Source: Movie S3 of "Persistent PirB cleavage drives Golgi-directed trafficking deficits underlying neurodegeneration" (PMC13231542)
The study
The authors study fragments made when PirB is cut by proteases, and test what the C-terminal fragment (PirB-CTF) does inside cells, using cultured cells, mouse neurons, mice and human brain tissue.

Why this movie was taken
It is a RUSH assay of secretory traffic in live HEK293T cells. The reporter, ssTdtomato fused to streptavidin-binding peptide (shown in grey), is held in the endoplasmic reticulum by a streptavidin hook. Biotin (40 µM), added at 00:00, frees it to move on through the secretory pathway. Four panels: columns are Control and GAT (a domain of the Golgi-associated adaptor GGA3, overexpressed); rows are Vector (empty plasmid) and PirB-CTF. So bottom right has both PirB-CTF and GAT. One scan every 5 min for 120 min; the clock runs from 00:00 to 120:00 (min:s). The scale bar is unlabelled here; the matching figure gives 10 µm.

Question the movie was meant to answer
After release, where does the reporter go and how does its signal change over time in each condition, and do PirB-CTF, GAT or both together make a difference?

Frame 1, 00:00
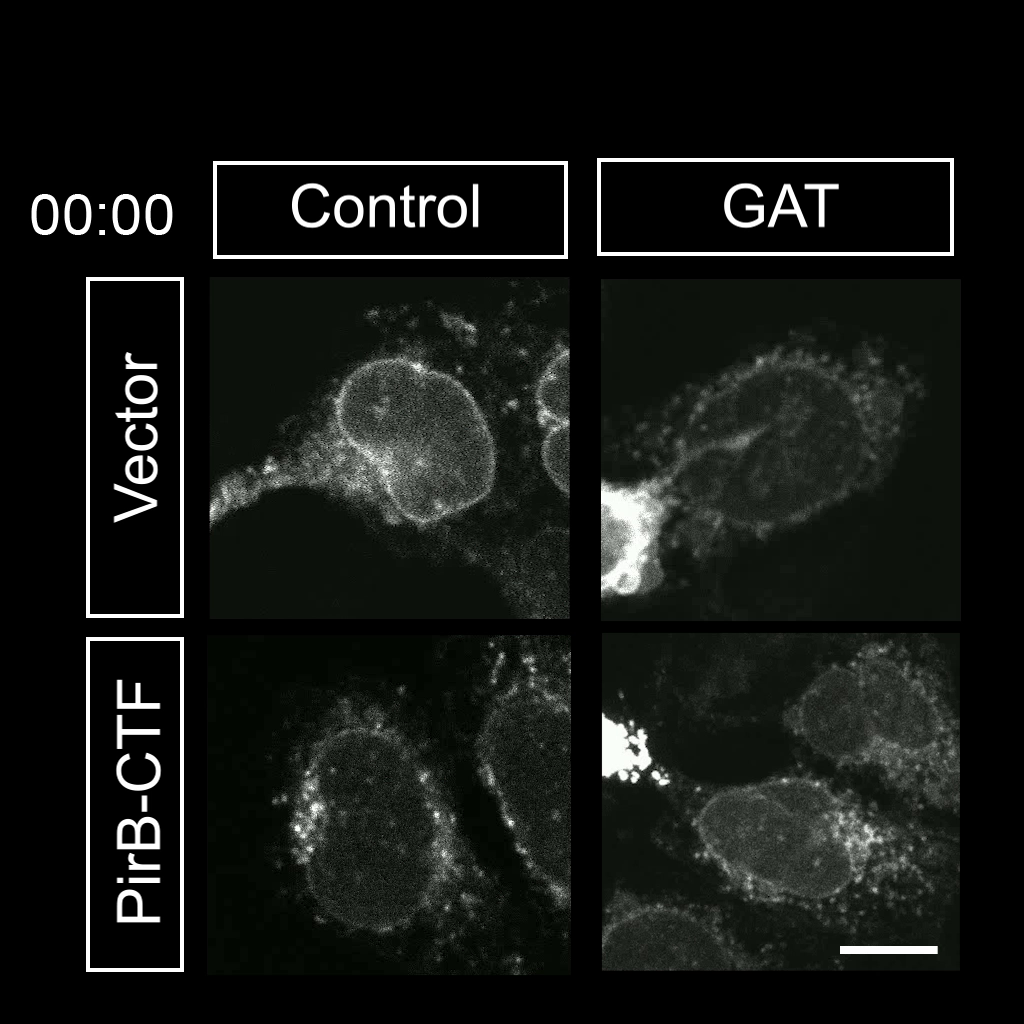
The secretory pathway is at its starting point: the ER still holds much of the tdTomato cargo because its streptavidin-binding peptide is tethered to the hook. Biotin should occupy streptavidin and free the cargo as a synchronized wave, normally through ER exit sites to the Golgi, then in carriers to the plasma membrane. With only a signal sequence, this cargo is probably soluble in the lumen, so secretion would drain the cell of signal. The experiment asks whether PirB-CTF alters this flow. In other work, the GAT domain binds active Arf GTPases and, overexpressed, can compete with coat adaptors at the Golgi, so GAT may perturb exit too.

ER retention is clearest in Vector/Control, where reporter outlines the nuclear envelope, which is continuous with the ER, and fills the cytoplasm diffusely. The other cells show fainter rims and more granular signal: PirB-CTF/Control has bright puncta flanking the nucleus, and PirB-CTF + GAT has a cluster at one nuclear side. Those puncta precede any biotin effect, so they may be leaked cargo, lysosomal tdTomato or aggregates; no marker distinguishes them. Expression also varies widely, with very bright neighbours in both GAT panels, so each cell is best judged against its own start.

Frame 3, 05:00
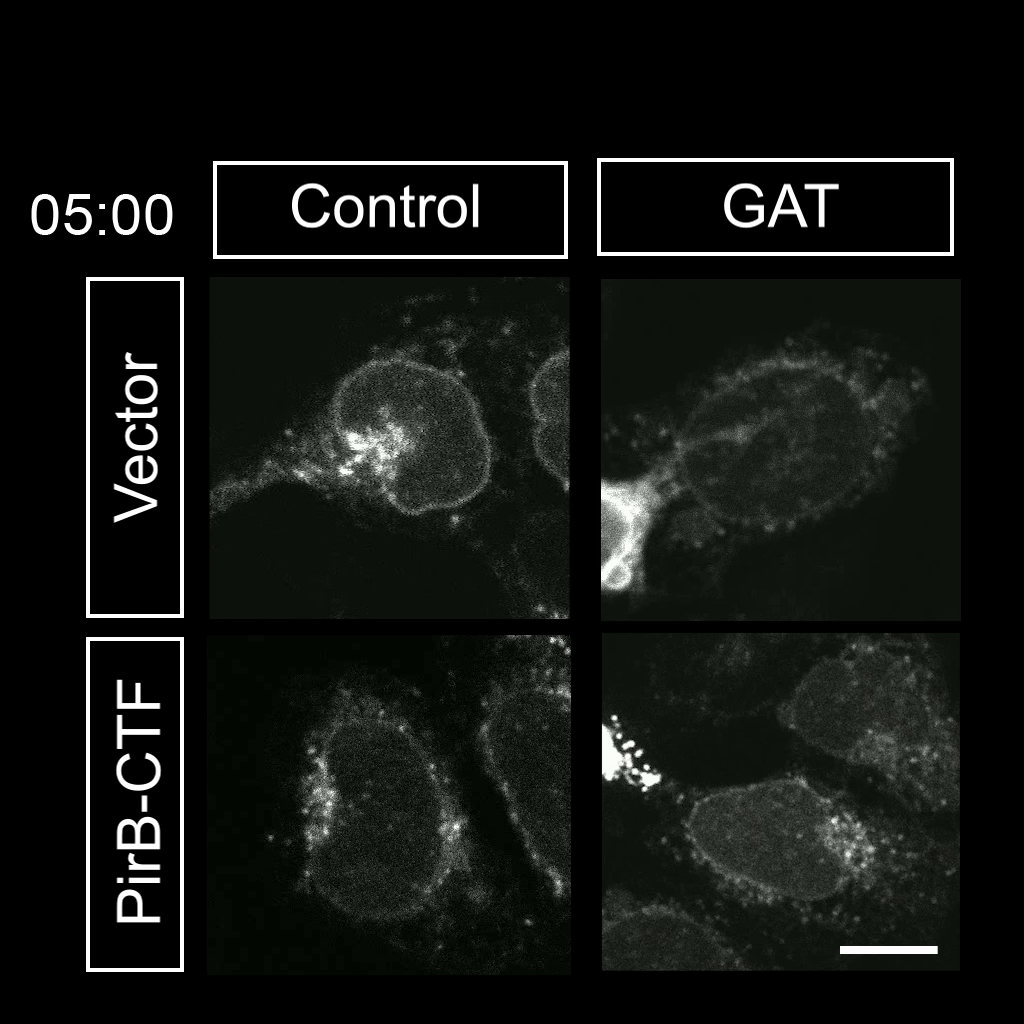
Biotin has released a first wave of cargo in the Vector/Control cell, which is gathering it into a tight, irregular cluster in the nuclear indentation where only diffuse signal lay at 00:00. The surrounding cytoplasm and the process to its side have dimmed, so the cluster probably drew on the peripheral ER. Its position and form suggest the Golgi, though no marker confirms this, and a small focus shift could exaggerate the gain. Five minutes is early: in U2OS cells a soluble GFP cargo peaked at the Golgi 20-30 min after biotin [PMC6175952], so this is probably a first arrival. The nuclear envelope is still outlined, so the ER is only partly emptied.

The other three conditions show no comparable new concentration. The Vector/GAT cell keeps its faint rim and scattered puncta, slightly dimmer, without a juxtanuclear cluster. With PirB-CTF alone, puncta still flank the nucleus, and with PirB-CTF + GAT the one-sided cluster was already there. Arrival may be slower in these cells, or pre-existing puncta and low ER cargo may hide it; one time point cannot separate these.

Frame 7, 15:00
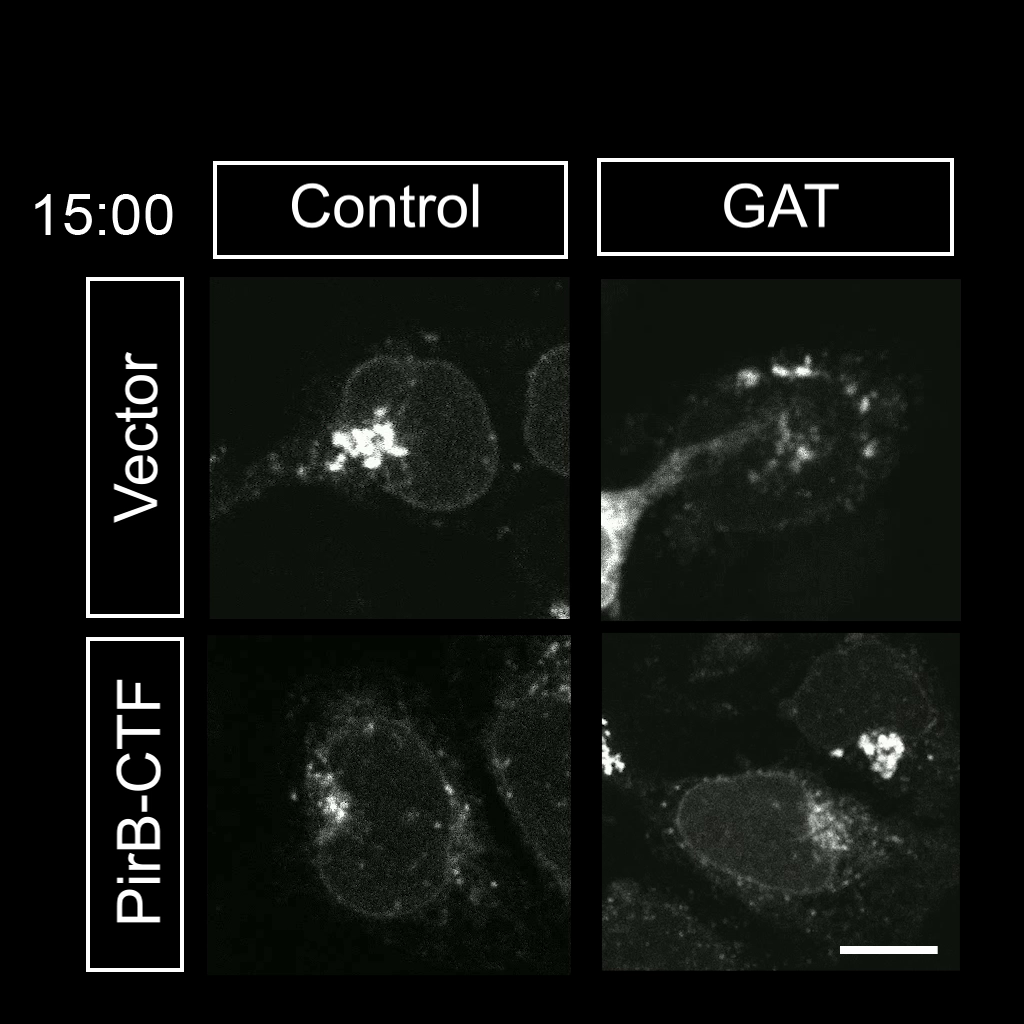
Released cargo keeps leaving the ER and concentrating in Golgi-like compartments, most completely in the Vector/Control cell. Its juxtanuclear cluster has become compact and intensely bright, while the nuclear envelope, peripheral cytoplasm and side process have dimmed, as expected when filling outpaces exit.

The Vector/GAT cell now shows that it was late rather than blocked. Bright patches and short elements appeared along one nuclear edge by 10:00 and along another by 15:00, as its rim faded. Cargo may be entering a dispersed Golgi, perhaps because GAT sequesters Arf, but swollen ER-exit or intermediate compartments would look similar. A further group over the nucleus forms at the tip of the bright neighbour's process, so it may belong to that neighbour.

With PirB-CTF alone, cargo gathers only modestly into a small focus beside the nucleus, with little gain after 10:00. The central PirB-CTF + GAT cell keeps its rim, and its cluster becomes only slightly denser, yet a neighbour builds a bright, compact cluster from 10:00. Either cells differ in plasmid expression, or the combination does not prevent Golgi arrival.

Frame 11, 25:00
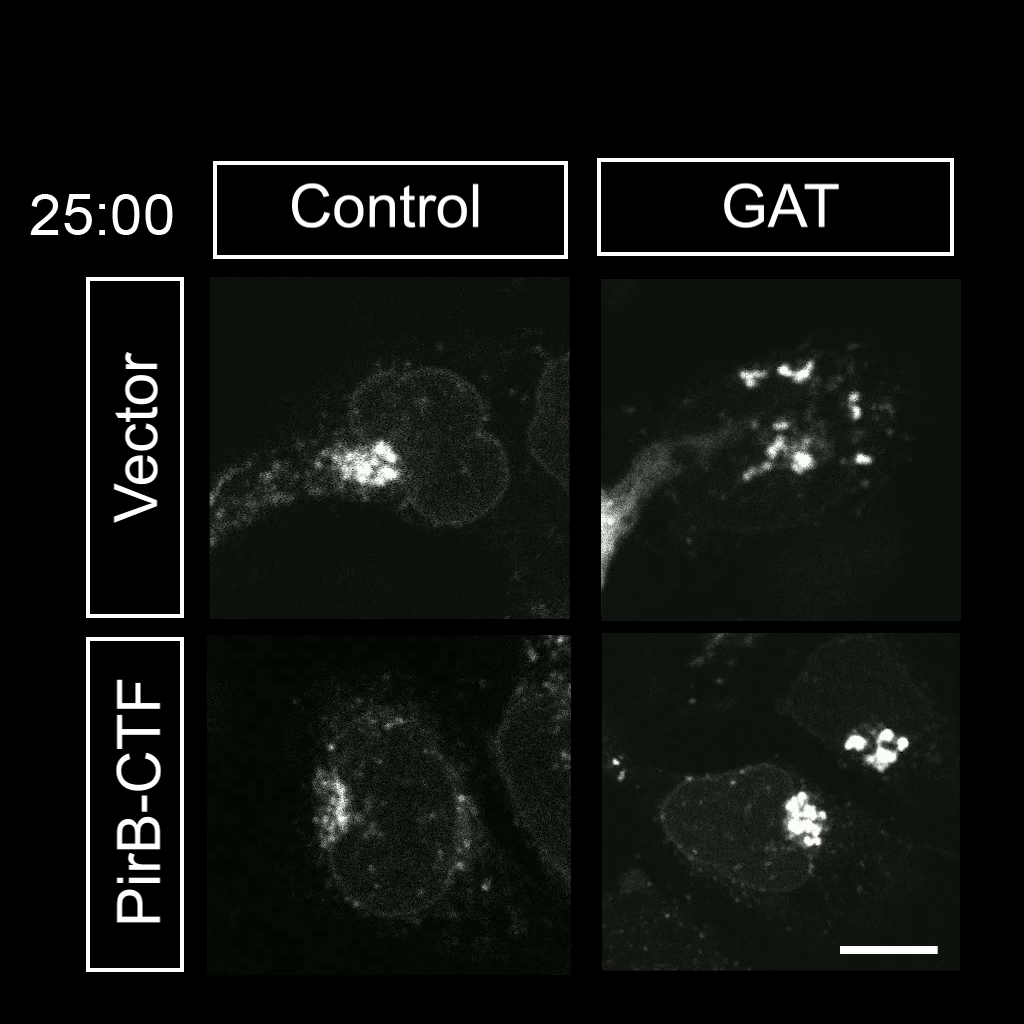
The Vector/Control cell is moving from filling its Golgi-like compartment to emptying it. Its cluster loosens and dims by 25:00 while fine granules appear along the adjoining process, as expected if post-Golgi carriers are now taking cargo outward. The process also shifts in this plane, so focus may contribute, and no fusion with the plasma membrane is visible.

The PirB-CTF + GAT cell is instead still loading. Between 15:00 and 20:00 its faint, grainy cluster condenses into bright, rounded elements, brighter again by 25:00, while the nuclear rim and surrounding haze fade. So the combination does not block arrival in this cell. Nor is a real delay shown: in the study's companion movie a Vector cell also gathers its cargo only from about 15:00 and is brightest near 25:00, so Vector/Control here may simply be a fast cell. The neighbour's cluster coarsens into larger rounded blobs, possibly swollen cisternae holding cargo.

With GAT alone, scattered patches sharpen and brighten without joining, which supports a dispersed Golgi. With PirB-CTF alone, the focus spreads modestly along the nuclear edge and gains little, so low cargo load or early exit both remain possible.

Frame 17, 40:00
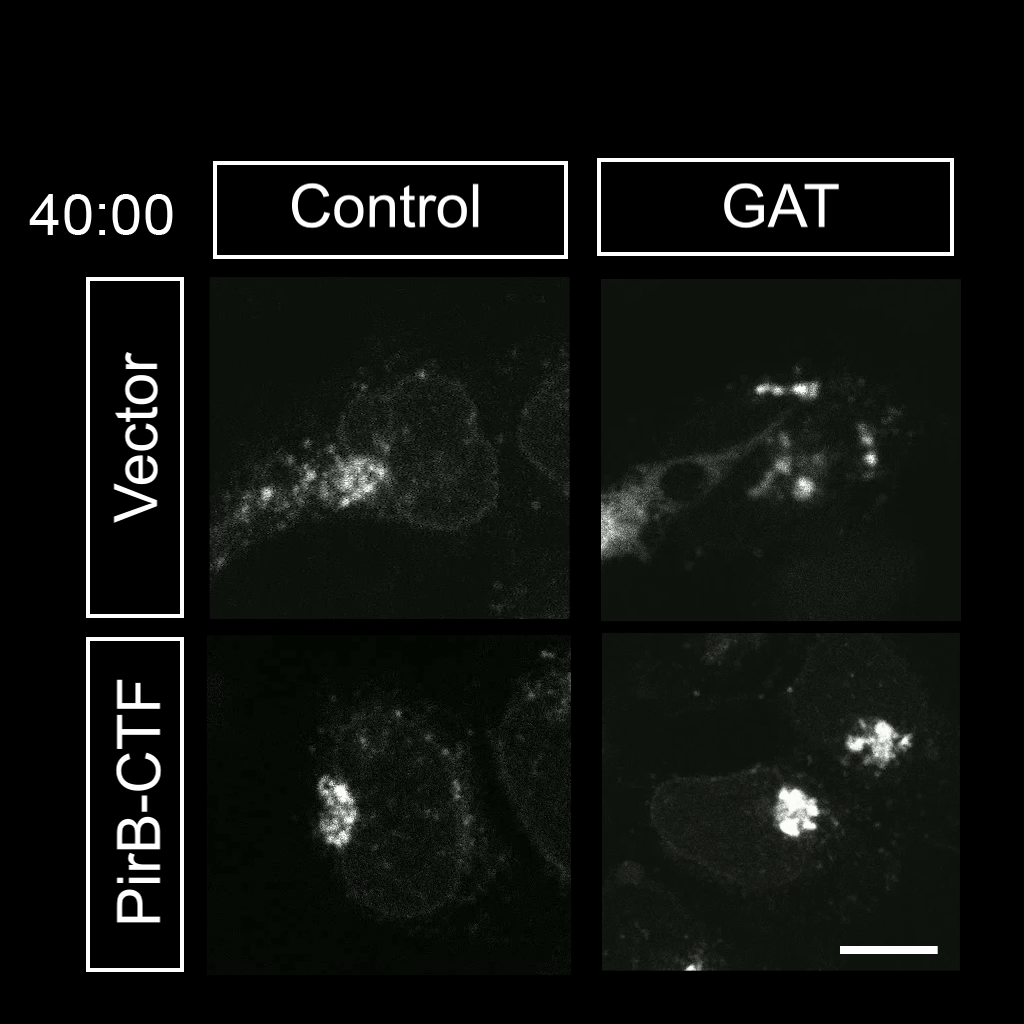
The Control cells now separate clearly by phase: with Vector the Golgi-like compartment is draining, while with PirB-CTF it is still filling. The Vector cluster has lost about half of its 15:00 signal, and coarser puncta become prominent along the adjoining process by 40:00. The cell as a whole has hardly dimmed since 20:00, so carriers, and perhaps endosomes, have spread cargo within the cell more than secreted it. In the PirB-CTF cell, the modest focus gains almost half again in signal and condenses by 35:00-40:00 into a bright, compact juxtanuclear cluster as surrounding haze and some puncta fade. That makes early exit, which I left open at 25:00, unlikely; slow delivery, slow exit or both fit better.

The PirB-CTF + GAT cell has lost more nuclear rim signal yet keeps an intense, tight cluster, so ER emptying continues without obvious Golgi clearance; saturated signal could hide modest loss. Its neighbour's rounded blobs break into finer elements, perhaps the start of exit. With GAT alone, patches stay dispersed. They all dim together between 35:00 and 40:00, which fits a focus shift at least as well as export.

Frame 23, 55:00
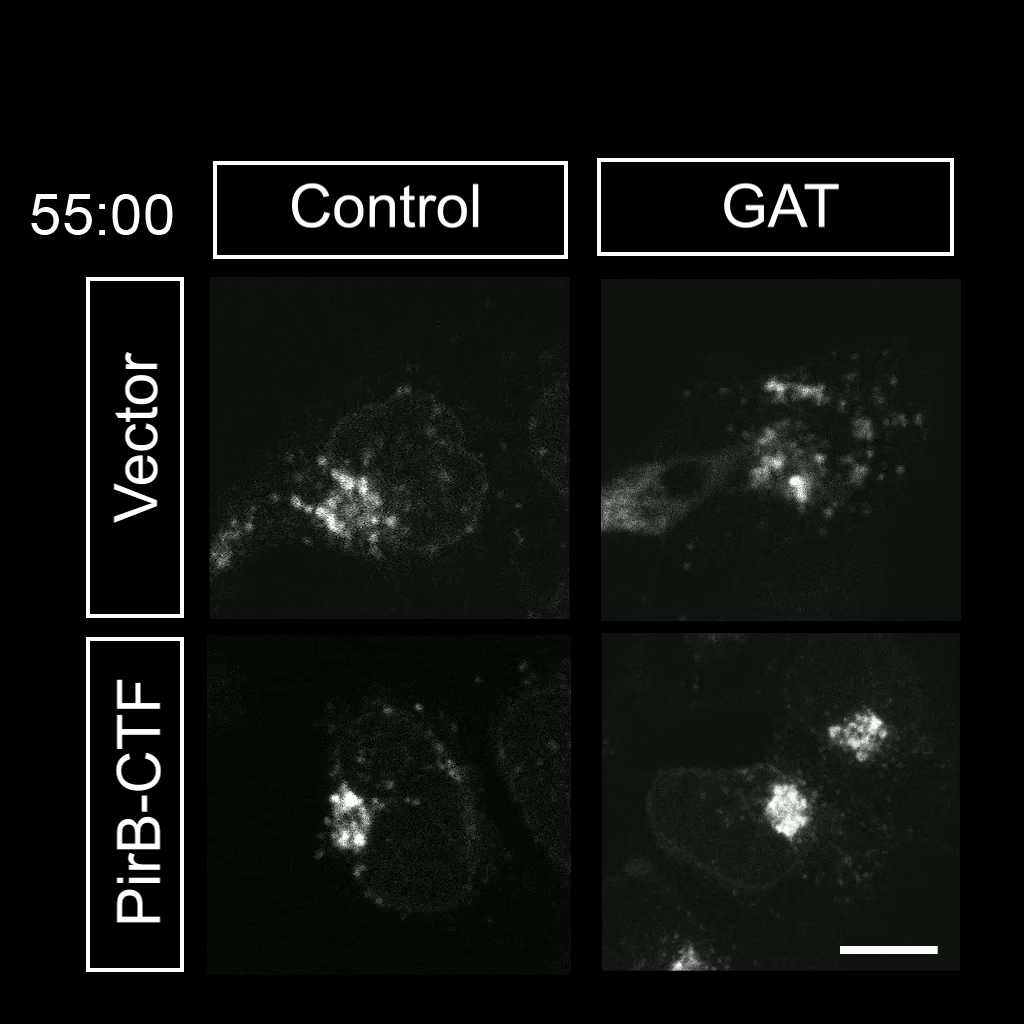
The PirB-CTF cells are holding cargo in their Golgi-like compartment, while the Vector/Control cell spreads its cargo into many smaller carriers or fragments. With PirB-CTF alone, the cluster stays bright and compact through 55:00. A few puncta lie beside it and along the opposite nuclear edge, so some export is possible, but too little to drain it visibly. With PirB-CTF + GAT, the central cluster also persists, close to its 40:00 signal although its saturated core shrinks. Fine puncta become easier to see around it. The neighbour's cluster turns finer and loses about a fifth of its signal, perhaps the first slow exit.

The Vector/GAT cell shows numerous small puncta beside its patches from 50:00, reaching farther around the nucleus by 55:00. All of its patches brighten together at 50:00, so a focus shift probably brought some puncta into view; export carriers or Golgi fragmentation may add to them.

The Vector/Control cluster scatters at 45:00, then regroups as coarse puncta and short branches beside the nucleus, while signal along the near part of the process thins. Late Golgi, endosomes and carriers may now be mixed here. The cell as a whole is hardly dimmer than at 40:00, so net secretion is not evident.

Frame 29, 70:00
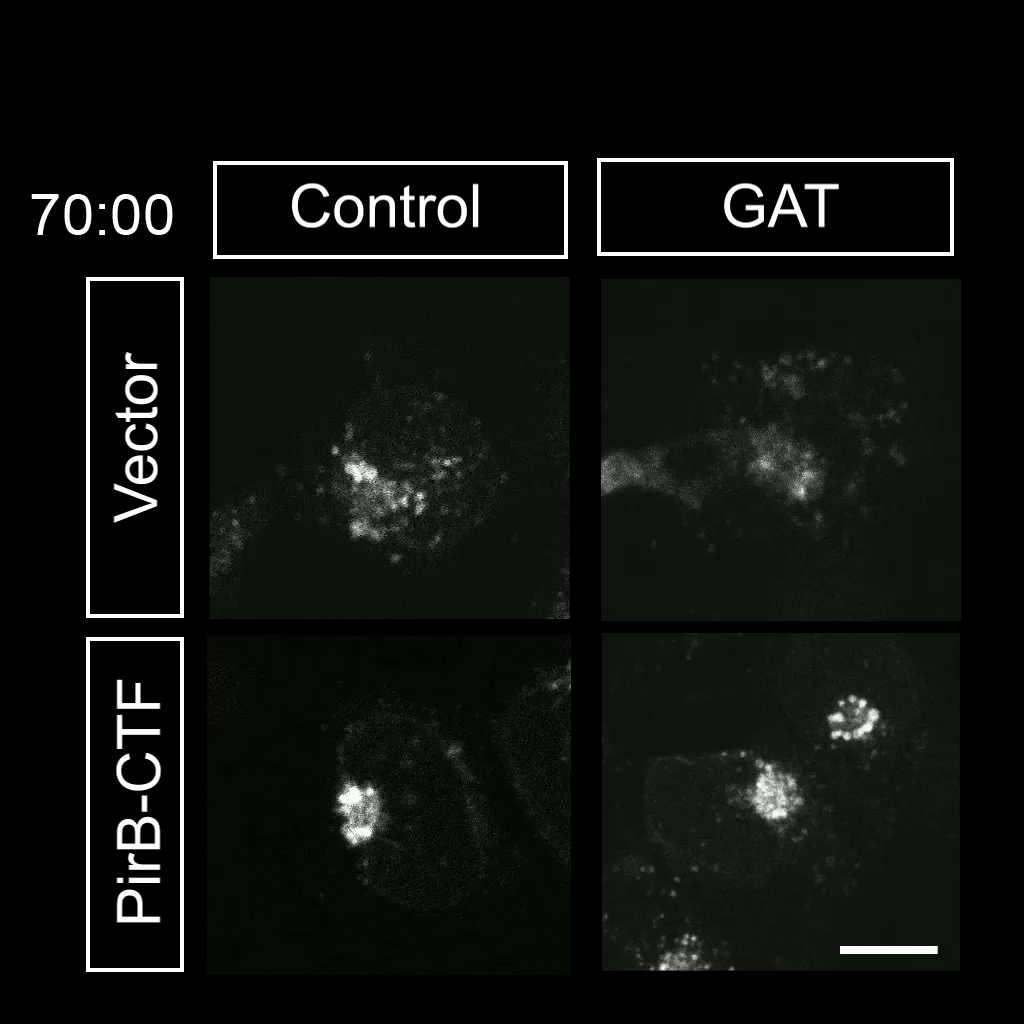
The central PirB-CTF cells still retain cargo in the Golgi-like compartment, while the Vector/GAT cell is losing its signal. With PirB-CTF alone, the cluster stays compact and is about a fifth brighter at 70:00 than at 55:00, as puncta around the nucleus thin out. Exit is therefore slow, but late supply or a better focus may also feed the gain.

With PirB-CTF + GAT, the central cluster loosens into grains, and bright, discrete puncta around it rise from about three at 50:00-55:00 to about ten at 70:00, so some cargo is probably leaving. Its neighbour's cluster resolves from 65:00 into a ring of bright, rounded bodies, possibly swollen cisternae or separated Golgi stacks around the centrosome. It has lost roughly a third of its 35:00 signal, so slow exit there remains plausible. A third cell, cut by the field edge, goes further: its compact patch loosens from 60:00 and puncta multiply around it by 65:00-70:00, although part of this is the cell moving into view.

The Vector/GAT patches dim and break up from 60:00, consistent with export, but they also blur, so focus drift may exaggerate the loss. In Vector/Control, cargo spreads into separate puncta over the nucleus while the side process dims: dispersal continues, but a substantial pool remains.

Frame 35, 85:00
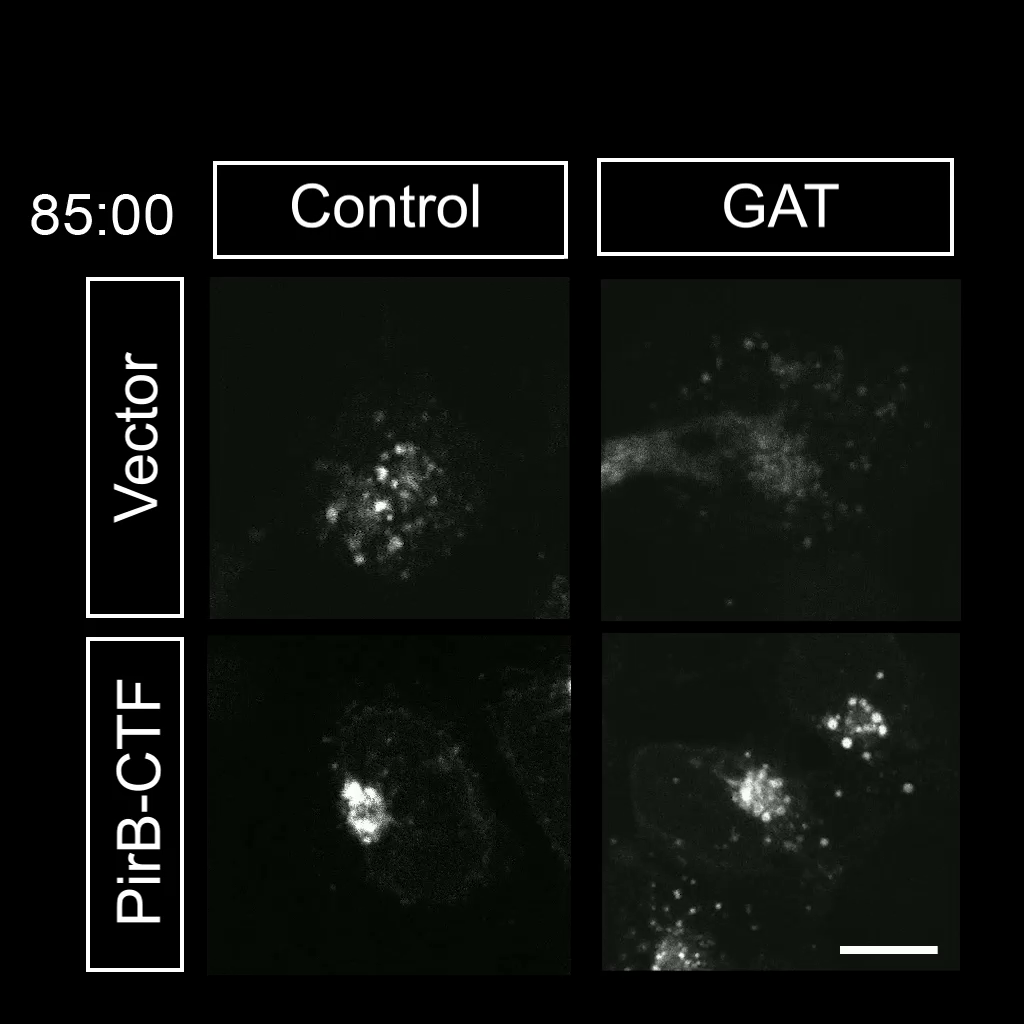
The two PirB-CTF conditions are diverging: cargo stays put with PirB-CTF alone, but spreads outward with PirB-CTF + GAT. The PirB-CTF-only cell keeps its compact, intense juxtanuclear cluster through 85:00 with only faint puncta elsewhere, so an exit defect remains the best reading. In PirB-CTF + GAT, the rounded puncta beyond the central cluster become larger, brighter and slightly more numerous by 80:00-85:00, continuing the rise seen at 70:00. The neighbour's ring opens, and bright bodies lie well outside it. These may be carriers, but a fragmenting Golgi or large endosomes would look similar. Large bodies also form late in a PirB-mut cell of the study's companion movie, which has no GAT, so they need not be an effect of GAT. GAT may be partly relieving the retention, perhaps by competing for a PirB-CTF partner, but this is a guess, and much cargo remains in the central cluster.

The Vector/Control cell replaces its last juxtanuclear patch with discrete puncta, probably carriers or endosomes, while its side process fades nearly out of view; a focus shift may contribute. In Vector/GAT, the central patch fades to haze, while the patches at the nuclear edges are reduced to scattered puncta. The small puncta stay crisp, so focus alone does not explain the fading, which is consistent with continued but incomplete clearance.

